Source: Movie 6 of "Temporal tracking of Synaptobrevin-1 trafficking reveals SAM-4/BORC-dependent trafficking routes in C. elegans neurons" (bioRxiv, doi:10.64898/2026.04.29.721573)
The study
The authors follow the synaptic vesicle protein SNB-1 (Synaptobrevin-1) in touch receptor neurons of living, anaesthetised L4 worms. They use the RUSH system: a streptavidin-KDEL hook is designed to hold SNB-1::SBP::eGFP in the endoplasmic reticulum until the worms are fed biotin, which frees it. They then ask which routes the protein takes and when.

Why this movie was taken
It is the no-biotin (0 min) condition, to be compared with worms fed biotin. The worm is otherwise wild type (transgene tbIs457); worms for this condition are raised on bacteria that cannot make biotin. The single panel shows the major neurite of a PLM neuron. Green is SNB-1::SBP::eGFP, the only marker. Spinning-disk imaging, 100x objective, 3.2 frames per second, played at 10 frames per second; the 226 frames would cover roughly 70 s if none were dropped. No clock is printed. White scale bar 5 µm. The bright area at the left edge is not labelled.

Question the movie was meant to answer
What does the SNB-1 signal in the neurite look like before biotin is given, and does any of it move?

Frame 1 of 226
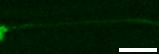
The PLM touch receptor neuron makes SNB-1, a synaptic vesicle membrane protein, at the ER and must send it down a long neurite to distant synapses. From other work, SNB-1 normally leaves the ER, passes through the Golgi and enters carriers that the kinesin-3 UNC-104 pulls along microtubules. Here the streptavidin-KDEL hook should grip the SBP tag and keep SNB-1 in the ER; biotin would compete for streptavidin and release it. Without biotin, the movie tests how tight that hold is, because any leak would probably appear as discrete carriers travelling along the neurite.

At this moment SNB-1 looks concentrated at the near end of the neurite, in a bright mass that is probably the edge of the cell body, where most ER lies, though it is unlabelled. The neurite itself holds only a faint, nearly continuous thread of SNB-1, somewhat stronger in its farther part, with one dim spot just outside the bright mass. A smooth thread fits hooked SNB-1 in the ER tubules that run into neurites, but SNB-1 in the plasma membrane or unresolved small carriers could look similar at this thickness. The spot may be a carrier or a local ER thickening; only later frames can show whether it moves.

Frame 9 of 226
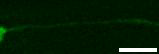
The hook still appears to be holding nearly all the SNB-1 back. Over these roughly 2.5 s no distinct SNB-1 carrier leaves the bright mass or travels along the PLM neurite. In other work kinesins run at mean speeds of about 0.5–1.5 µm/s (PMC4199485), so a bright carrier that kept running would have covered about 1 to 4 µm, a visible part of the scale bar. Instead the neurite keeps its faint thread, still stronger in its farther part, with brightness that flickers from frame to frame without a path that can be followed.

The dim spot beside the mass does not advance outward. It fades in and out near the same place, which weakens the idea of a running carrier and leaves a paused carrier, a local ER thickening or noise. The mass and the adjoining neurite shift slightly together, probably from small worm movement rather than transport. A short interval and weak signal cannot rule out rare or very dim carriers.

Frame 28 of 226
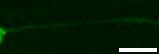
The PLM neuron still sends no distinct SNB-1 carrier down this stretch of neurite over roughly another 6 s. A carrier running steadily at kinesin speeds would have covered at least 3 µm and probably more than the scale bar, yet no single spot can be followed along the thread in either direction. The stronger far segment also keeps its position, so it is not a travelling packet; it may hold more ER or plasma-membrane SNB-1, or simply lie better in focus.

The clearest change is at the near end. Within the first second the bright part of the presumed cell body shrinks by about a quarter as it and the adjoining neurite shift sideways by roughly 0.2 µm, and then recovers a little. The neurite gains no SNB-1 as this happens, so the worm has probably moved part of the cell body out of view or focus rather than exported protein. A small bright point recurs where the neurite leaves the cell body, but it only brightens and dims there.

This steadiness fits retention in the ER. It does not mean that individual molecules are still: hooked SNB-1 could probably diffuse within a continuous ER membrane without changing the thread's overall brightness, and evenly spread plasma-membrane SNB-1 would look equally steady.

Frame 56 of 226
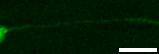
The PLM neuron still shows no clear SNB-1 export along the neurite over about 9 s more, so the hook continues to look effective. Faint patches appear just outside the presumed cell body and fade again, but none can be followed outward or back, and they are no stronger than the flicker elsewhere. The thread does not brighten overall, and its stronger far segment stays put.

The presumed cell body edge comes slightly further into view, and the small bright point at the neurite's exit shifts with it. That shared shift suggests movement of the worm or a small focus change rather than SNB-1 flowing outward. It also makes the point more likely to be a structure at the cell body's margin, perhaps dense ER, than a departing carrier. Leaked SNB-1 at the Golgi could also form such a point, and this single marker cannot separate the two.

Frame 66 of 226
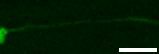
The PLM neuron still holds SNB-1 in place: over about 3 s more, no carrier can be followed along the neurite in either direction. The most informative feature is a faint SNB-1 patch just under 1 µm beyond the presumed cell body. It recurs at nearly the same spot for about 2 s, varying in strength, while a carrier running at typical UNC-104 speed would have moved about 2 µm or more. This patch lasts longer than the fleeting ones noted before, so it may be a real fixed structure, such as a local ER thickening or a stalled carrier, although it remains barely above the flicker.

The bright point at the neurite's exit also stays at the cell body margin, and the far segment keeps its extra SNB-1. After roughly 20 s, the neurite has gained no obvious SNB-1, which fits a tight hook, but dim or unresolved carriers could still pass unseen.

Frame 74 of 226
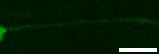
The hook still appears to hold most SNB-1 in the PLM neuron: over another 2.5 s or so, no carrier can be followed convincingly outward or back along the neurite. The best candidate is inward. A faint SNB-1 patch a little over 13 µm beyond the presumed cell body shifts toward it by somewhat under 1 µm, about 0.4 µm/s. That would fit a slow dynein-driven carrier or a sliding ER feature, but it barely rises above the flicker, and chance alignment could probably produce it.

The faint patch just beyond the cell body reappears several times, and keeps roughly the same distance from the margin when the cell body and adjoining neurite shift by a few tenths of a micrometre. That suggests something anchored in the neurite, although it is still close to the flicker.

The cell body now shows less of its bright area, but this is probably the worm moving it partly out of view or focus. The neurite does not gain SNB-1 as this happens, so nothing suggests that the cell body has emptied into it.

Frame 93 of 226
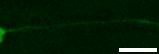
The PLM neuron continues to hold most SNB-1 back: over about 6 s more, no carrier can be followed convincingly along the neurite, although a steadily running UNC-104 carrier could have crossed more than the scale bar. The slow inward candidate reaches roughly 11 µm beyond the presumed cell body in the first 4 s and is then lost in the thread. That makes about 2 µm of inward travel at 0.4 µm/s since it was first noticed, which is suggestive but only just stronger than chance flicker. The thread just outside the cell body is continuous at some moments and almost lost at others, without a brightening that passes outward. The patch just under 1 µm out no longer stands out reliably from this flicker, so my earlier case for an anchored structure there was too strong.

The far segment keeps its extra SNB-1, and its brightest point keeps returning to one place, about 18 µm beyond the cell body. A local ER thickening, a stalled carrier or the best-focused part of the thread could each do this. After almost 30 s, the picture still fits SNB-1 held in ER that extends into the neurite, though a small leak into dim carriers or plasma membrane would look much the same.

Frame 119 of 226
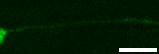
The PLM neuron still keeps SNB-1 back. Over roughly 8 s more no carrier can be followed convincingly along the neurite, although a steady run at typical UNC-104 speed would have crossed the scale bar. More of the presumed cell body comes into view and looks brighter in the last 3 s, and the bright point at its margin moves with it by a few tenths of a micrometre. That reverses the earlier partial loss from view and fits slight worm movement or refocusing better than new SNB-1 arriving. The point's continued attachment to the margin again argues against a departing carrier.

The short block of signal now just outside the cell body has no traceable path, and its squared edges suggest compression. The far segment keeps its extra SNB-1. Its brightest point flickers from moment to moment, but its average position stays about 18 µm beyond the cell body, which still fits something fixed, such as an ER thickening or a stalled carrier. After about 37 s, ER retention remains the simplest reading, though dim carriers could go undetected.

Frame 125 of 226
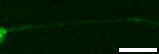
The PLM neuron still shows no SNB-1 export over these 2 s or so, although a carrier running at typical UNC-104 speed would have moved about 2 µm or more. The neurite next to the presumed cell body briefly looks like one continuous strand leading from the margin, then turns patchy again. A faint patch about 2 µm out lingers near one place for around a second before it blurs into the thread, so it neither runs outward nor returns. The squared block noted earlier disappears within a few frames without moving on, which supports compression rather than a carrier.

The bright point stays at the cell body's margin, and the far segment keeps its extra SNB-1 while its peak wanders back and forth. A continuous strand fits hooked SNB-1 in ER running from the cell body into the neurite, but plasma-membrane SNB-1 would also be continuous, so this view does not separate them.

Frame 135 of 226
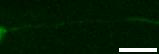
The PLM neuron still sends out no SNB-1 carrier that can be followed over these 3 s or so. The new event is a sudden dimming of the whole visible cell. The presumed cell body stays bright for most of the interval and then loses about half of its signal within about half a second. The neurite dims at the same moment along its whole length, by roughly a quarter to a half. The far segment can still be seen, but it too has lost about a third. SNB-1 could hardly leave or be degraded that fast, and no part of the neurite gains what the cell body loses, so this is not export. The worm has probably shifted out of the focal plane; a brief drop in illumination could look the same.

Patches near the cell body trade places without a continuous path. A short, square-ended stretch about 7 µm out appears without any approaching spot, so it is probably compression. ER retention still fits, but dim carriers would now be harder to see anywhere along the neurite.

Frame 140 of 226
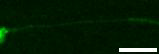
The PLM neuron still sends no SNB-1 carrier along the neurite that can be followed over these 1.5 s or so. The presumed cell body regains its signal over about a second and ends about a quarter brighter than before the dimming, and its margin and the bright point there sharpen together. The neurite recovers at the same time along its whole length, including the far segment, which returns to its former level. New synthesis or flow of SNB-1 could hardly refill every part at once, and no brightening passes along the neurite. The recovery therefore supports a shift in focus rather than lost protein. The brighter, sharper cell body suggests that the worm has settled at a slightly different depth, which a simple flicker of illumination would not explain.

A faint patch about 1 µm beyond the margin wavers by a few tenths of a micrometre without running. It lies near the patch I had discounted, so a fixed ER thickening or stalled carrier remains possible, but unproven. SNB-1 held in the ER is still the simplest reading.

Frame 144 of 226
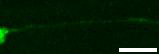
The PLM neuron still holds SNB-1 back, with no carrier that can be followed along the neurite over these 1.2 s or so. The presumed cell body grows brighter over a slightly larger area and now clearly exceeds its level before the dimming, by roughly half, so this is more than a recovery. Its margin and bright point stay in nearly the same place, and the neurite's signal hardly changes. SNB-1 could hardly accumulate by half in about a second, so the cell body has more likely moved into better focus.

The faint patch just under 1 µm beyond the margin stays near one place throughout, whereas a steadily running UNC-104 carrier would have moved about 1 µm. Its recurrence modestly strengthens the case for a fixed structure, such as an ER thickening or a stalled carrier, though it is still weak and lies in the glare of the brighter cell body.

Short brighter stretches midway along the neurite appear and vanish without a path. The far segment keeps its extra SNB-1, but its abrupt near edge is probably sharpened by compression, so I would not read that edge as a true ER or membrane boundary.

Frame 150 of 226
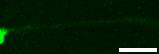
The PLM neurite loses much of its visible SNB-1 signal over these 2 s or so, but probably not the protein itself. The far segment drops by almost half and the rest of the thread by roughly a quarter to a third, mostly in the last second. The presumed cell body stays bright, even slightly stronger, with its margin in place; parts of it are now at the display ceiling. Carriers leaving would have to run out along the neurite or back to the cell body, and none can be followed. Bleaching should not spare the cell body so abruptly. The neurite has more likely slipped out of focus while the cell body stayed in it. This differs from the earlier dimming, when cell body and neurite faded together.

The far segment softens and loses most of its extra signal. That makes it more likely that its excess came largely from better focus, rather than locally dense ER or membrane SNB-1. The patch just under 1 µm beyond the margin also fades in place, so it remains unproven. ER retention still fits, but dim carriers would now be hardest to detect.

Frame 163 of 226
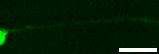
The PLM neurite regains only part of its visible SNB-1 over about 4 s. The far segment strengthens first and peaks around 3 s in, but it ends at little more than 60% of its strength before the dimming. The thread nearer the presumed cell body brightens slightly at about the same time, with no signal spreading out to refill it. Carriers would have to arrive along the thread, and none can be followed in either direction. A partial, simultaneous recovery still fits a focus shift better than protein lost and replaced. It suggests that the neurite, unlike the bright cell body, now lies somewhat out of the focal plane, though some bleaching could add to the loss.

A faint SNB-1 patch between 2.5 and 3 µm beyond the margin returns close to its former place and keeps it, whereas a running UNC-104 carrier would have moved several micrometres. That favours a fixed structure, such as an ER thickening or a stalled carrier, although compression sharpens its outer edge. The patch just under 1 µm out is less distinct from the cell body's edge.

The far segment's remaining extra signal also returns in its old place, so focus or a local SNB-1 excess could still explain it. Retention in the ER remains the simplest reading, but dim carriers could have passed unseen.

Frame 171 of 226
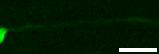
The PLM neuron still holds SNB-1 back: over these 2.5 s or so, no carrier can be followed along the neurite. The likeliest candidate is the patch between 2.5 and 3 µm beyond the presumed cell body. It spreads into a brighter stretch that ends up reaching roughly 4.5 µm out, but its brightest part moves out, back and out again, whereas a running UNC-104 carrier would have left as a compact spot and covered about 2.5 µm. The stretch ends close to the edge of a compression block, so I would not read its lengthening as transport. The peak itself stays near its old place, which still fits an ER thickening or a stalled carrier.

The nearer patch stays just under 1 µm from the margin, but is weak by the end. The presumed cell body and the neurite shift sideways together by a few tenths of a micrometre, so the cell body's smaller visible area probably reflects worm movement rather than lost SNB-1. The far segment gains a little signal, now smoother, but stays well below its earlier strength, which still fits ER or membrane SNB-1 lying partly out of focus.

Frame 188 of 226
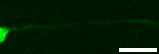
The PLM neuron still holds SNB-1 back: over these 5 s or so no carrier can be followed along the neurite, although a steady UNC-104 run could have crossed the scale bar. The stretch that had spread outward does not keep going. It contracts to a patch between 2 and 3 µm beyond the presumed cell body, lengthens and contracts again, so it was probably not an outgoing carrier. The patch's repeated return to one place supports a fixed ER thickening or stalled carrier.

The best new candidate is a brighter stretch midway along the neurite, which appears for about a second. Spots before and after it lie progressively farther out, but they differ in shape and form no continuous path, so I would not call it transport. A point near the outer end of the far segment also comes and goes in place.

The presumed cell body's margin moves outward by about 0.2 to 0.3 µm in the last second or so. The neurite does not dim as it does so, which fits worm movement better than SNB-1 returning.

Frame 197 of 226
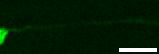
The PLM neuron still holds SNB-1 back: over these 2.8 s or so, no carrier can be followed along the neurite, although a steady UNC-104 run would have covered about 3 µm. The patch nearly 3 µm beyond the presumed cell body lengthens and shortens but does not leave. At the end, as the cell body slips back and sideways by 0.1 to 0.3 µm, the patch shifts slightly too and keeps about the same distance from the margin. That modestly favours something fixed in the neurite, such as an ER thickening or a stalled carrier.

Near the cell body, SNB-1 briefly forms a clearer, continuous strand from the margin, but no brightening passes outward along it, as expected for ER or plasma membrane running into the neurite.

The far segment fades in the last second without signal moving away from it. This resembles the earlier, stronger dimming and again points to focus, rather than loss of SNB-1.

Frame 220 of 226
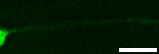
The PLM neuron still holds SNB-1 back. Over these 7 s or so, no carrier can be followed along the neurite, although a steady UNC-104 run would have covered about 7 µm. The best candidate is the patch between 2.5 and 3 µm beyond the presumed cell body. It lengthens to about 5 µm out, where a compression block ends, and a faint spot then appears slightly farther along, but no continuous path links them and both are gone by the end. On average the patch still peaks near its old place, though with less contrast, so a fixed ER thickening or stalled carrier there remains possible.

By the end, SNB-1 forms a smoother strand that tapers from the cell body's margin into the neurite, as expected for continuous ER or plasma membrane. Cell body and neurite shift sideways together by about 0.2 µm, so worm movement or focus probably exposes this junction. The far segment varies but stays at roughly two thirds of its strength in the first 40 s.

Over nearly 70 s the neurite has gained no SNB-1, and its far part has lost visible signal, probably through focus with some possible bleaching. That fits ER retention, but cannot exclude dim carriers or an evenly spread leak.

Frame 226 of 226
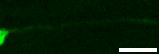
The PLM neuron ends the recording with SNB-1 still concentrated in the presumed cell body and no carrier that can be followed along the neurite. Over these last 2 s or so, a steady UNC-104 run would have covered about 2 µm. Instead, patches 1 to 7 µm beyond the cell body lengthen, break up and reappear without a consistent direction. The strand at the neurite's exit becomes patchier while the margin barely moves, so its earlier smooth taper was partly flicker and is weak evidence for continuous ER.

A brighter point near the outer end of the far segment recurs close to one place, which could be an ER thickening, a stalled carrier or simply the best-focused part.

Compared with the start, the visible cell body is clearly brighter and the far segment about a quarter to a third dimmer. Most of this dates from the abrupt shifts between about 42 and 47 s, so focus explains it better than SNB-1 returning to the cell body. Across about 70 s without biotin, the simplest reading is that the hook holds most SNB-1 in the ER. ER identity remains unproven without a second marker, and dim carriers or an even plasma-membrane leak remain possible.

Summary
A PLM neuron makes SNB-1 at the ER and normally sends it through the Golgi into carriers, which UNC-104 pulls along microtubules to distant synapses. Here the streptavidin-KDEL hook should hold SNB-1 in the ER, since no biotin is present to release it. Throughout (about 70 s if no frames were dropped), SNB-1 stayed concentrated in the presumed cell body, with a faint, uneven thread along the neurite. No single carrier could be followed convincingly, although a steady run at 1 µm/s would have crossed the visible stretch. At about 42 s the cell body and the whole neurite dimmed together and recovered within about 2 s, and the cell body then became roughly half brighter than before and stayed brighter. At about 47 s the neurite dimmed, and its far part never regained more than roughly three quarters of its strength. These changes were too fast, and too unconnected with flow, to be protein loss and return; the worm probably shifted in depth, perhaps with some bleaching. Retention in the ER is the simplest reading, but this movie alone does not prove it.

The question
Before biotin, SNB-1 in the neurite appears as a weak, roughly continuous thread, far dimmer than the presumed cell body (frames 1, 74, 171 and 226). Bright, steady export is absent. In the authors' movie 20 min after biotin, a beaded neurite sends many carriers outward at about 0.5–0.9 µm/s. The same measurement finds them easily there and finds nothing comparable here, though it would detect an added test spot about half as bright as the middle of the thread, moving steadily for 12 s.

The thread may not be entirely still. In the first 41 s, its flicker tends to shift along the neurite in both directions, more clearly inward, at about 0.4–1.2 µm/s; the background beside the neurite shows no such tendency. The best single candidate is a faint patch moving inward by about 2 µm at 0.4 µm/s (frames 68–87), only just above chance. Dim leaked carriers or sliding ER features could cause this. After the focus change inward motion is no longer detectable and outward motion is marginal. The stretches that lengthened near the cell body (frames 163–171 and 197–220) ended close to compression-block edges and are not evidence of transport. One neurite over about 70 s cannot measure leak.

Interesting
First, some SNB-1 is already in the neurite before release. It could be hooked SNB-1 in neuritic ER, which in another C. elegans neuron, PVD, extends into the axon and primary dendrite (PMC6362286), or leak into plasma membrane or small carriers. In the authors' no-biotin movie of a PLM cell body, SNB-1 outlines the nucleus and a surrounding network, as ER would. A related synaptobrevin reporter is also held in the ER before biotin in rat neurons (PMC9894587). I am confident of the signal, not its compartment in the neurite. An ER marker, surface labelling of SNB-1's exposed end, and photobleaching would help.

Second, the weak collective motion before biotin would matter if real, because it would mean a small, dim leak or moving ER. My confidence is moderate that the flicker is not random, and low that it is SNB-1 carriers. Uncompressed movies of several neurites, with an ER marker and unc-104 and dynein mutants, would separate these.

Third, SNB-1 is enriched at fixed places. Averaging many frames leaves peaks between 2.5 and 3 µm and about 18 µm beyond the cell body, whereas the patch just under 1 µm out does not survive averaging. ER thickenings or stalled carriers could explain the fixed peaks, but focus and the compression grid also shape them. Uncompressed imaging with ER and carrier markers would test this.

